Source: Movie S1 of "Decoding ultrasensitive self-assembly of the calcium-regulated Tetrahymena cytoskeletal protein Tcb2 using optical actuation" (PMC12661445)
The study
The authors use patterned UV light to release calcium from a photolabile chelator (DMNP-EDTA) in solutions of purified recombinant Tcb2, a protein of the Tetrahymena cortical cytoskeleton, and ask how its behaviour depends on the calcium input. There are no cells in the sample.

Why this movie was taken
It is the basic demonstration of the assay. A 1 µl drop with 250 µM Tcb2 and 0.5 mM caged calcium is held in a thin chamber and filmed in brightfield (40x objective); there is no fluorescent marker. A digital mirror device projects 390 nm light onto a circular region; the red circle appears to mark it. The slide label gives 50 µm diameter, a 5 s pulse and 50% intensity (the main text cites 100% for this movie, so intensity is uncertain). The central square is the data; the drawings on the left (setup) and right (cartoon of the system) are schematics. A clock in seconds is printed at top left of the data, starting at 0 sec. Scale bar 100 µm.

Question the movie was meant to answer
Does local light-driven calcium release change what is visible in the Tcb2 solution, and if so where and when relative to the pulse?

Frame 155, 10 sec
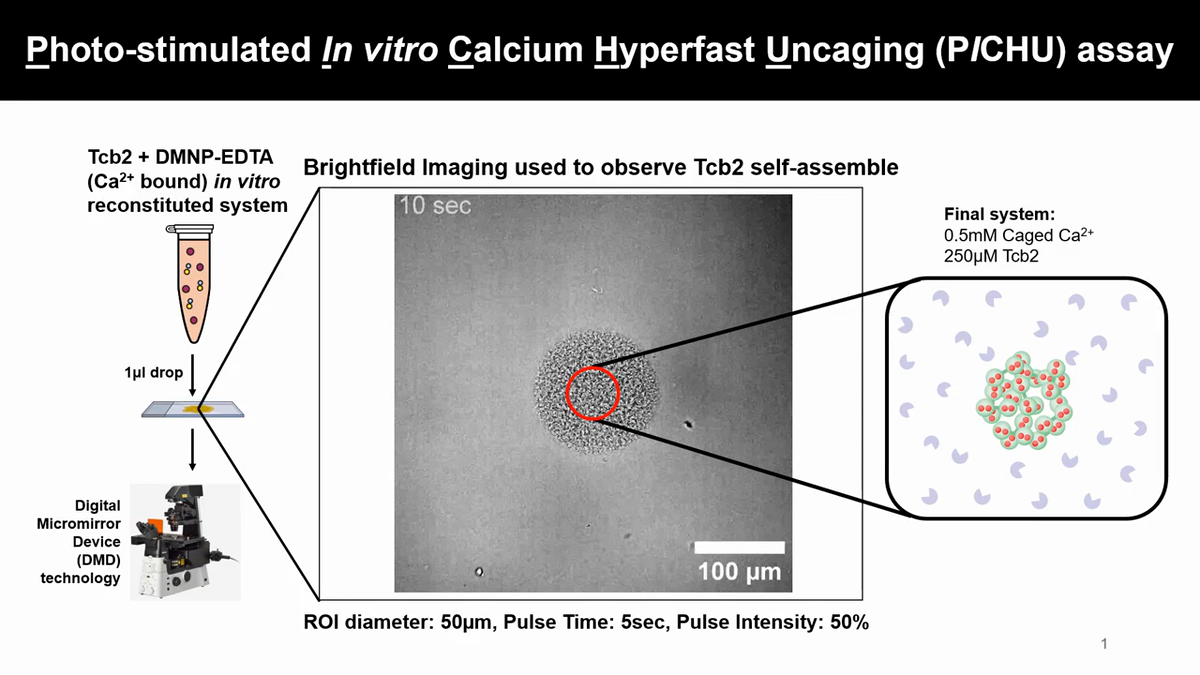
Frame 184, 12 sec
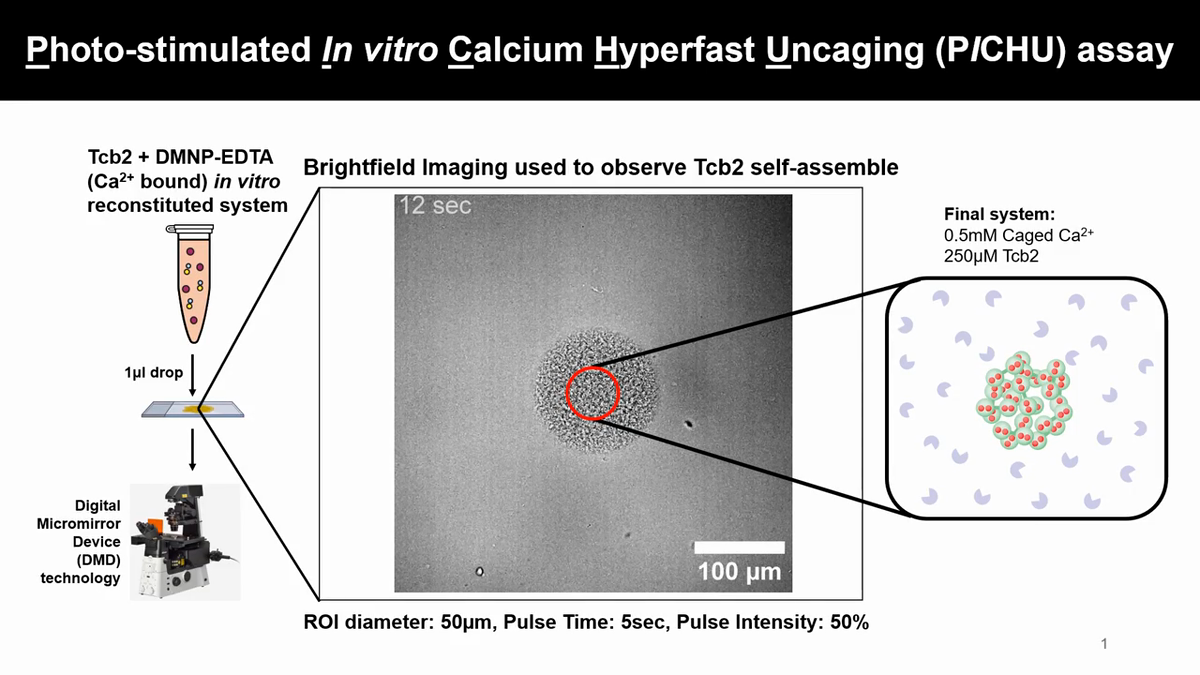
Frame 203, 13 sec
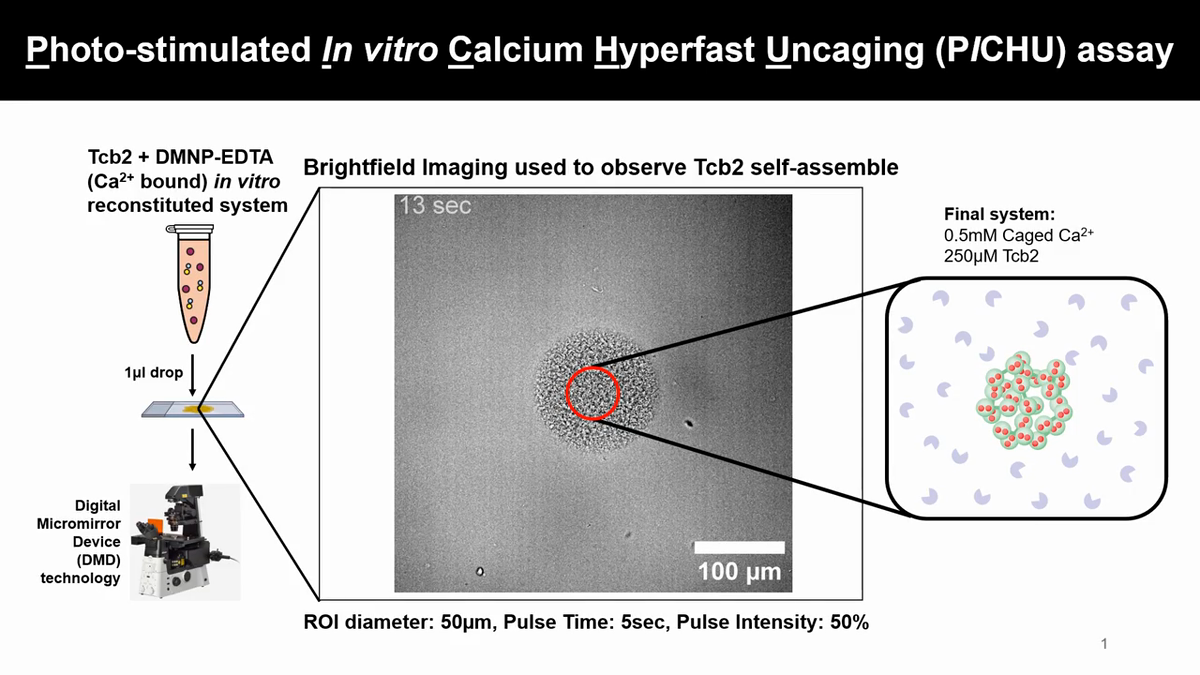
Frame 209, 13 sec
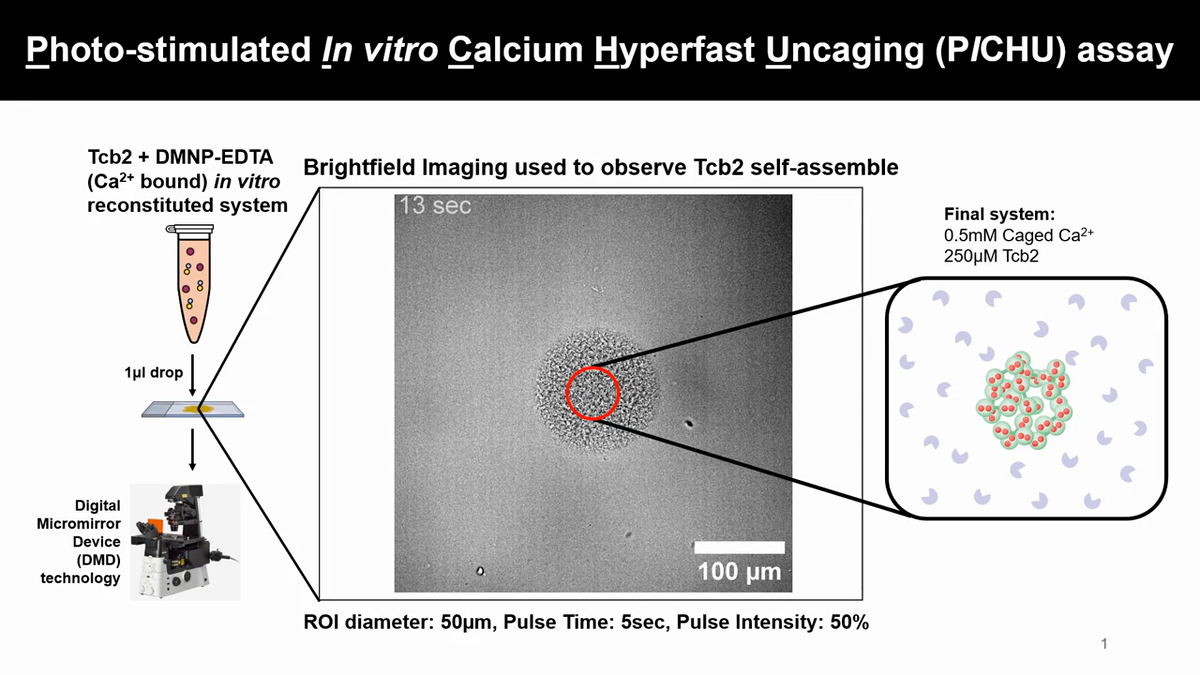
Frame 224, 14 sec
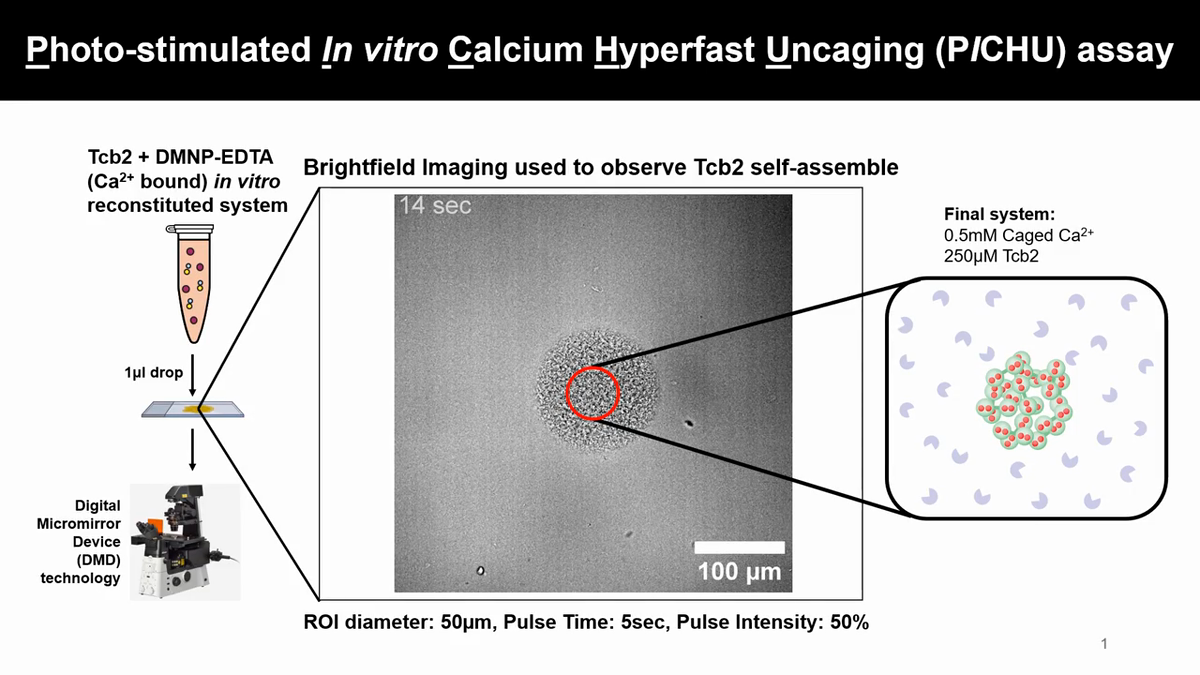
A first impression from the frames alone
The assemblies grow by a moving edge but weaken by fading in place from the margin. Frames: from about 10 to 14 sec the outermost band loses about half its greatest darkness and the circle about 15%, yet the limit of the grain stays within about 1 µm between compared frames. Assembly and loss therefore look different: a travelling edge on the way out, a graded thinning without clear retreat on the way back. Inference: Tcb2 may detach slowly where calcium loading was lowest, with assembly and disassembly having different calcium thresholds or rates (hysteresis). Local loosening or a slow axial drift could also lower darkness.

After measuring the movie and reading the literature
Tcb2 networks thin in place, margin first
After the calcium-releasing light goes off, the round protein network spreads a little further, then slowly loses its darkness, proportionally most toward the rim, while its visible grain stays registered and its outline moves much less.

When light frees calcium in a Tcb2 solution, a grainy disc spreads outward. The first reader noticed that, once dark, the disc seems to pale from its rim rather than shrink. What causes the paling was not testable here: no protein label, no focus series. The paling itself is real and repeats.

In Movie S1, frames 155-224, the lit centre loses 10% of its darkness and the 60-64 µm band 51%, in every quadrant. The grain limit moves 1-2 µm, and the grains stay registered without swelling (this movie only). Proportional loss is greater outside than in the centre in 6 of 6 network recordings measured, across S1, S2 and S4. Absolute loss peaks near the rim in only 3 of 6. Growth differs: the grain edge travels about 18 µm during the pulse and another 7 µm in about 2 s of dark.

The contrast should not be overdrawn. Contours of fixed darkness move in by 2 to 12 µm in S1, and in S2's small-spot panel the grain edge also draws in by 4 to 20 µm depending on level. The whole profile sinks, proportionally faster outside.

Artefacts are unlikely to explain it all. Integrated darkness drops 29-51% in 4 of 4 recordings computed; refocusing should only move light about. Beads do change slightly in S1 and visibly in S2, so focus may contribute. The single no-network control, EF4, shows only a faint central haze that clears.

The best reading is slow departure of Tcb2 from a stationary network, but coarsening of fine material remains open: darkness falls by a larger fraction than grain contrast in 6 of 6. The paper's plots support a lag: estimated calcium-loaded Tcb2 at the boundary falls nearly to zero within about 5 s of the pulse while the radius scarcely falls. That does not show two calcium thresholds, nor why the rim pales first: low loading, less material or chelator entering.

The paper reports partial edge recession, then a stable network; its contrast-based boundary would miss thinning inside it. I did not open Figs 3 and 5 as images. The sister paper PMC13035854, opened, already states that calcium leaves fast and the network dissolves slowly. So the principle is known. What remains is the rim-graded darkness loss over persistent grain, a modest correction to how 'sustained' is scored.

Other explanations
1. Axial focus drift (about 12% as main cause; likely a minor contributor). For: in S1 one bead sharpens (33.4 to 36.6), the other is nearly flat (30.5 to 29.9); beads visibly change look in S2. Against: refocusing should redistribute light over a few µm, but integrated darkness falls 29-51% in 4 of 4 without a growing bright halo. No focus series to settle it.
2. Clearing of an absorbing uncaging product (under 5%). Against: EF4's haze is strongest in the centre and too small. One control only.
3. Coarsening or loosening without protein loss (about 18%). For: darkness falls by a larger fraction than grain variance in 6 of 6 (S1; S2 small 42-55 µm -57% against -44%; S2 large 107-129 µm -55% against -37%; WT 98-107 µm -41% against -29%; EF1 -32% against -13%; EF2 -31% against -17%), as if fine scatterers vanish or merge first. Against: no swelling in S1; grain itself later falls. Not excluded.
4. Within protein loss: chelator and free Tcb2 exchanging inward, or simply less material at the rim, rather than low calcium loading. The movies cannot separate these.
5. Display or compression effects: unlikely given background fitting and the EF4 panel.

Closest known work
PMC13035854 (Nat Commun 2026, overlapping authors; opened, passages read) is nearest: Ca2+ unbinds rapidly after light-off, then the network 'slowly dissolves via the unbinding of Tcb2 from other Tcb2 proteins'; after 1 s flashes it mostly dissolves in 29 s; growth follows the diffusing calcium edge. Same: slow loss lagging fast calcium removal. Differs: it reports quick outward relaxation on light-off, which S1 grain tracking does not show; the passages read give no rim-graded darkness loss over a stationary grain. Its SI and videos were not read. Left as new: only that spatial pattern and its size.
PMC12661445 (source; opened): edge recession and persistence by boundary radius.
PMC10775985 (Plasmodium centrins, Ca-inducible reversible condensation; not opened, abstract opening seen): related reversible assembly.

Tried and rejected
A check used a wrong centre (segmentation took in overlay lines); discarded. Checks failed or were cut in part (S2 large, EF4); redone in a check. S2 large grain contours in a check are unreliable (far noise) and not used. EF3 last frame was cut; not counted. Swelling or contraction as cause: tested in S1, not found. Photoproduct haze: tested in EF4, rejected. 'Absolute loss is always greatest at the rim': came out in only 3 of 6, dropped. Searches on condensate dissolution and spatial memory gave nothing closer.

